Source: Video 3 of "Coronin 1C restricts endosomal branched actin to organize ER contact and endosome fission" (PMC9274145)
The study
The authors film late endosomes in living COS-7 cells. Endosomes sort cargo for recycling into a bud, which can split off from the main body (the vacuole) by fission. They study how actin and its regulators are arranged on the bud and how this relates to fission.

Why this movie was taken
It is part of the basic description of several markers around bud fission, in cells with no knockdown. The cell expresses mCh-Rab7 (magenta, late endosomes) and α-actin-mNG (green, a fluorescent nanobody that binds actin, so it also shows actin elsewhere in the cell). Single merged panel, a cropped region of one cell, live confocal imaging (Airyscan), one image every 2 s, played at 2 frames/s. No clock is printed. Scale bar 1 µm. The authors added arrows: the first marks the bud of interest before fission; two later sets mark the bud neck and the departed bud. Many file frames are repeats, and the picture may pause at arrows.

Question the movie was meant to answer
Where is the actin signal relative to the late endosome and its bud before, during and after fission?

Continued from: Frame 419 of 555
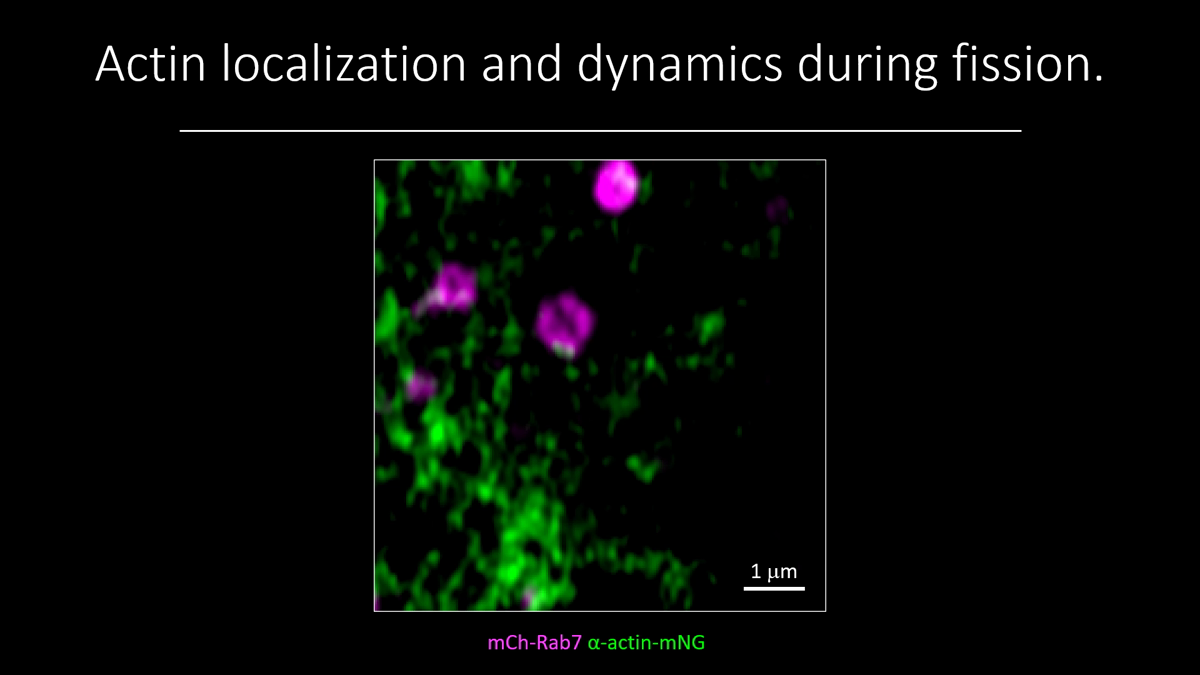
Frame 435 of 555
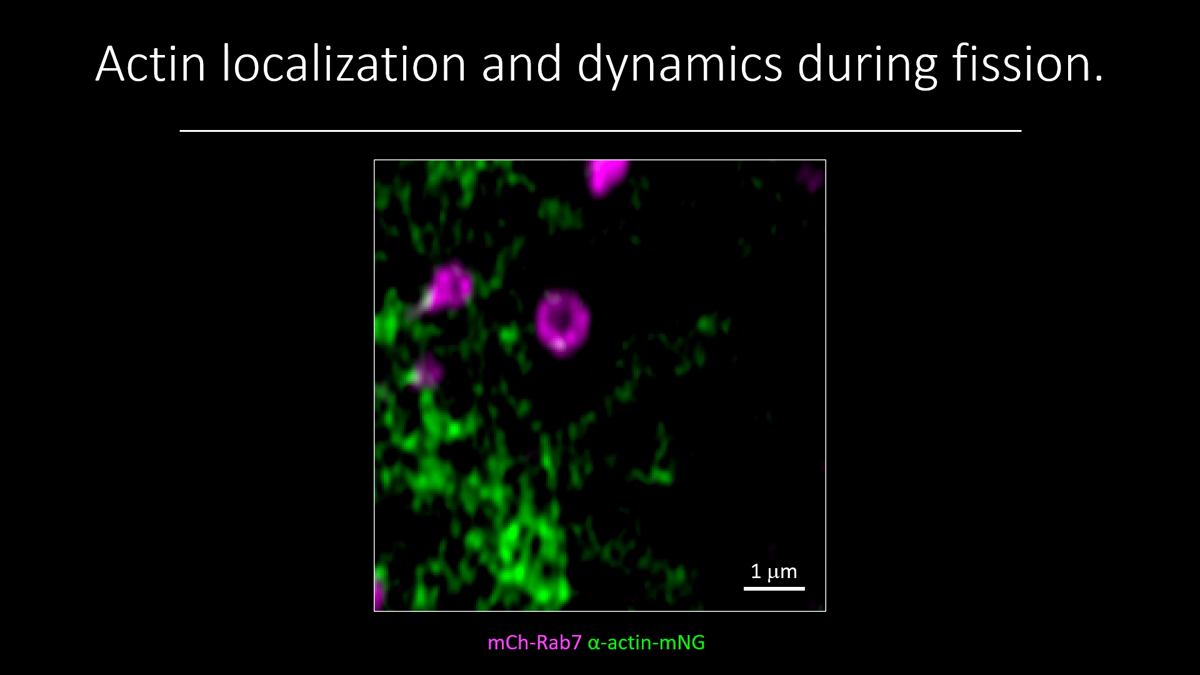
The large late endosome keeps its actin domain but holds less actin there. The short strip on the outer edge of the rim has shrunk to a spot about 0.2 µm wide that lies within the Rab7 signal, so the outward filament growth I suggested was not sustained. Disassembly is probably outpacing assembly for now, though a slight tilt of the vacuole could contribute. The vacuole has rounded up around a clear lumen, with no bud. A fainter actin overlap on the opposite rim may be a new small patch or a passing filament.

The second endosome retains its side process at the same site, with actin strongest at the base and extending faintly outward. The tubule is therefore lasting, but its actin is again more base-weighted, closer to the large endosome's pattern. Its former neighbour has moved back about 0.2 µm and regained actin on its outer side, another sign of rapid turnover; no Rab7 joins the two. No fission is visible.

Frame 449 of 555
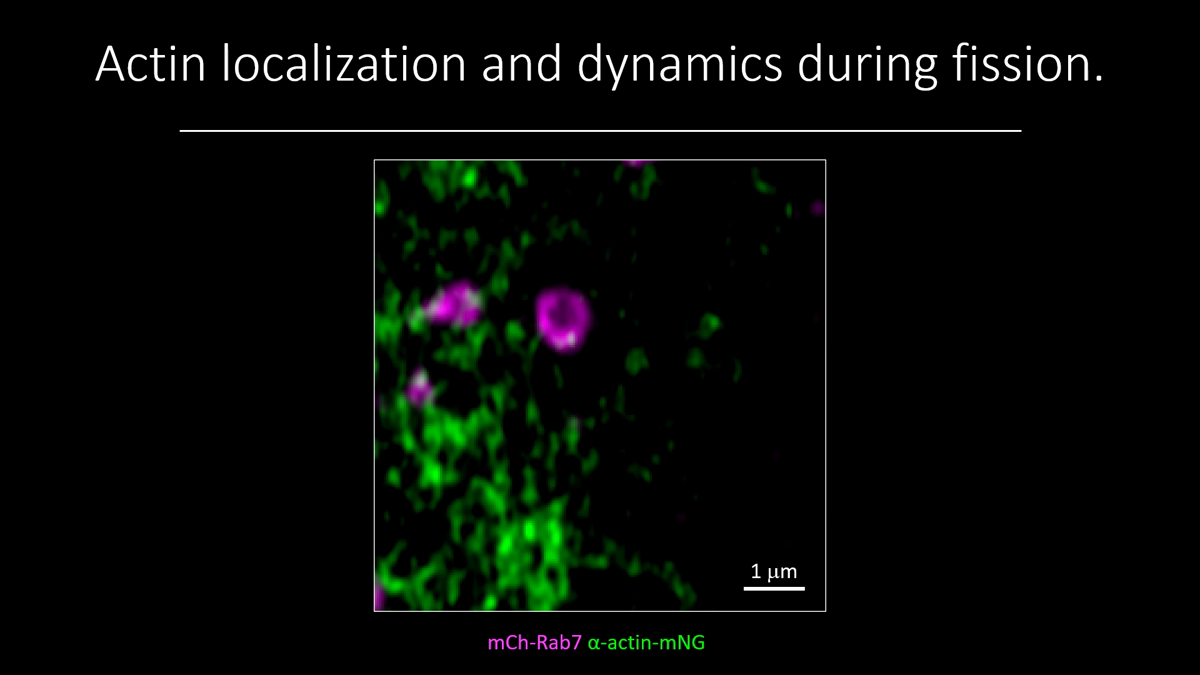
The large late endosome still holds its actin domain, with no bud. The patch stays on the same part of the rim, now a small bright spot with a fainter one beside it, and its signal has about doubled since the last image, so the decline has paused. It is still only about a seventh of what the bud's base carried just before fission, although the meshwork elsewhere has not dimmed. A small population of filaments therefore seems to keep turning over at a site that has lost most of its actin. The faint actin on the opposite rim is gone, which favours a passing filament or a short-lived patch over a second domain.

The second endosome moves about 0.3 µm and stretches toward its process, which now reads as a broad Rab7 taper with actin along one edge and at the tip. A motor pulling there could draw vacuole membrane into the process, though the tip actin borders meshwork. Another actin overlap has appeared on the opposite side, so actin is not confined to one domain here. The neighbour has become more compact and carries its actin on the side facing the second endosome; rotation or rapid turnover could explain the switch. No Rab7 joins them, and no fission is visible.

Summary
Late endosomes keep cargo for degradation in a vacuole and draw cargo for recycling into a bud that can be cut off. Here, the largest Rab7 endosome carried a local actin patch from the start (frame 1) and kept it on one side while moving, though its strength fluctuated several-fold, so the site was probably anchored, perhaps by WASH and Arp2/3 (neither labelled). A bud appeared beside the patch by frame 47, then shortened and lengthened repeatedly. Actin at the bud's base about doubled by frame 153, and the bud thinned into a tubule by frame 183. Rab7 continuity was lost between frames 183 and 251, and the vacuole rounded up. The marked fragment first sat where the tubule's tip had been, then was about 2.8 µm further away by frame 309. The vacuole kept actin through frame 449 without a new bud, but progressively less of it.

The movie holds 21 different images, and the arrow pauses only repeat one of them. At 2 s per image, the bud appears at about 6 s, lasts 18–20 s, and is released between 24 and 26 s; the carrier moves at about 1.4 µm/s; the last image is at 40 s. The second endosome kept a side process, with more changeable actin, and showed no confirmed fission.

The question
Largely answered for this event. Before fission, actin lies beside the bud and then at its base, the neck where bud meets vacuole (frames 77, 153, 167 and 183), with little along most of the bud. Around fission (frames 183 to 251), most actin stays at the base on the vacuole, with about half its former signal; a weak signal overlaps the bud's tip and then the released bud. Afterwards, the vacuole keeps its patch, fairly steady at first (frames 309 and 373) but at a quarter or less of the pre-fission level from frame 403 on, while the carrier shows no clear actin in frame 309. Actin thus stays on the vacuole side, as ARP3 does in a companion movie, whereas in another FAM21 of the WASH complex leaves along the bud, with some remaining on the vacuole.

The cut itself is not resolved, and the weak bud signal could be meshwork. The carrier's identity relies on the arrows, supported by its matching Rab7 content; other faint Rab7 spots are present, one close to the fragment's first position in frame 373. One event cannot show that actin causes fission.

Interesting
1. The actin domain outlasts fission but fades and makes no new bud (frames 251 to 449). Meshwork actin and the vacuole's Rab7 do not dim, so bleaching or focus loss is unlikely. In the ARP3 companion movie the neck signal stays strong after fission, so Arp2/3 might remain while filaments are lost, though that is a different cell. I am confident of the decline, less so about why. Image actin, ARP3 and coronin 1C together after fission, and inhibit Arp2/3 acutely.

2. The bud shortened and regrew at the same site (frames 107 to 153), and the vacuole went from teardrop to round (frames 167 to 183, then 251). This could reflect changing motor pull against a stabilised base, as in a model where dynein pulls the tubule while branched actin at the neck pushes on the endosome (PMC8047104); tilt out of focus is an alternative, so confidence is moderate. Fast volumetric imaging with labelled microtubules, plus acute motor inhibition, would test it.

3. Actin recurred where the second endosome touched small neighbours (frames 77, 153 and 183), and stayed on both after separation (frame 373). It might aid docking or splitting, or be chance overlap; confidence is low. Compare contacts with randomised positions, and use photoactivated Rab7 to test membrane continuity.

